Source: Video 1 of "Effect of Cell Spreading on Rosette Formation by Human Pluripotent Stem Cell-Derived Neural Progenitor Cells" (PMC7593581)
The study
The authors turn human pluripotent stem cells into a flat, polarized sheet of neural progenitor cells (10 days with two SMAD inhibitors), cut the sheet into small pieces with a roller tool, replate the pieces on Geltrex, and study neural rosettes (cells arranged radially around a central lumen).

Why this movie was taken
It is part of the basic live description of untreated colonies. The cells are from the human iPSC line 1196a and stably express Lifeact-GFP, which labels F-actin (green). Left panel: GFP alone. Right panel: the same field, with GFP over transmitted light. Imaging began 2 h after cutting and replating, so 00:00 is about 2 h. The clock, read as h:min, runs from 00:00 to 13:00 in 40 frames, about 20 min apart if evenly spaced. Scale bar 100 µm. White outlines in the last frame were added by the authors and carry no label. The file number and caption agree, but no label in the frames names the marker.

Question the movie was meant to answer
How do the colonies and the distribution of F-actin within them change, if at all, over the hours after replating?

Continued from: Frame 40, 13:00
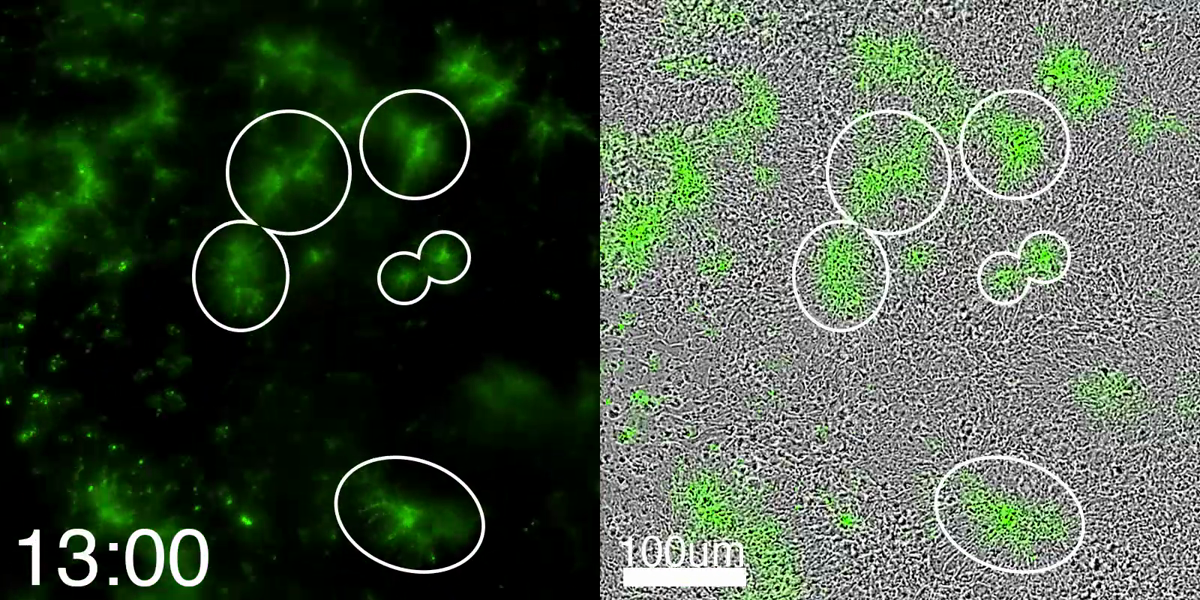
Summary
Neural progenitors form a polarized sheet whose apical actomyosin belts share tension while basal adhesions grip Geltrex. Cutting interrupts that network and frees the edges. At 00:00 the large piece keeps its cut shape, with F-actin in scattered patches, while a smaller piece is curled. By 01:40 cells extend protrusions onto Geltrex. From about 02:20 to 03:20 one margin draws in and F-actin builds into a band about 120 µm long, probably a rolled edge or a tensed cable. Spreading then dominates: neighbouring pieces meet by about 03:40, and cells move beyond the band after 05:40. The band frays between 07:20 and 09:20 as the sheet flattens. Meanwhile F-actin separates into local foci, seen in the outlined regions from 06:20 and clearer by 08:00. The upper round region keeps a compact streak mainly because its surroundings dim; the oval truly tightens, its bright patch shrinking from about 45 µm long (06:40) to 20 µm (12:40). Some apices probably constrict together while cells between groups lose apical F-actin, but Lifeact cannot show force and no open lumen is resolved.

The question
Yes, both change. The colonies go from compact, sharp-edged pieces covering about half the field (00:00) to a spread layer covering nearly all of it (08:00-13:00). F-actin goes from broad, patchy coverage, through a transient marginal band (03:20), to separate foci, some with radiating streaks (11:00, 13:00). The movie answers this clearly for colony shape and for the overall F-actin pattern. It answers only partly whether these foci are rosettes: their arrangement fits emerging rosette centres, but no lumen, junctions or polarity marker is visible. The study's separate PODXL-GFP movie helps: that apical marker also goes from covering the colony to a few local foci over the same hours, so the F-actin foci are probably apical. A focus jump at 04:40, thickness blur and a more than twofold fall in overall signal after 06:20 prevent reading brightness as F-actin amount. One movie of one field cannot show how typical this is.

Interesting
First, spreading may break the apical sheet apart without needing contraction. In the study's PODXL movies, the apical signal fragments by about 03:00 with a ROCK inhibitor, about 06:00-07:30 untreated, and later still, after about 07:30-10:30, with LPA. Contractility would then hold the apical domain together rather than split it. Confidence is moderate for the order, low for the cause, with one movie each and different colony shapes; blocking spreading on a weakly adhesive matrix would test it.

Second, apical groups may both separate and approach. Between 08:00 and 13:00 the two lobes' outlines move from about 89 to 99 µm apart and the upper lobe and upper round region from about 89 to 107 µm, while the small circles' centres close from about 50 to 38 µm and their outlines join. Confidence is moderate for the movement, low for true fusion; confocal ZO-1 imaging and laser cuts between groups would test it.

Third, the F-actin band is temporary and later lies inside the spread sheet. It may be a fold that stores tissue and then unrolls. Confidence is moderate; z-stacks with membrane and basal markers would separate a fold from a cable, and myosin inhibition would test tension.

Fourth, by 13:00 cells fill areas with little F-actin signal between foci, including a dark area about 75 µm long beside the old fold. They have probably lost or reduced their apical domains, since PODXL-GFP also disappears from cell-filled areas in its own movie; uneven Lifeact expression or focus could still contribute. Confidence is moderate; imaging PODXL and F-actin in the same cells, with PAX6 and aPKC staining, would help.

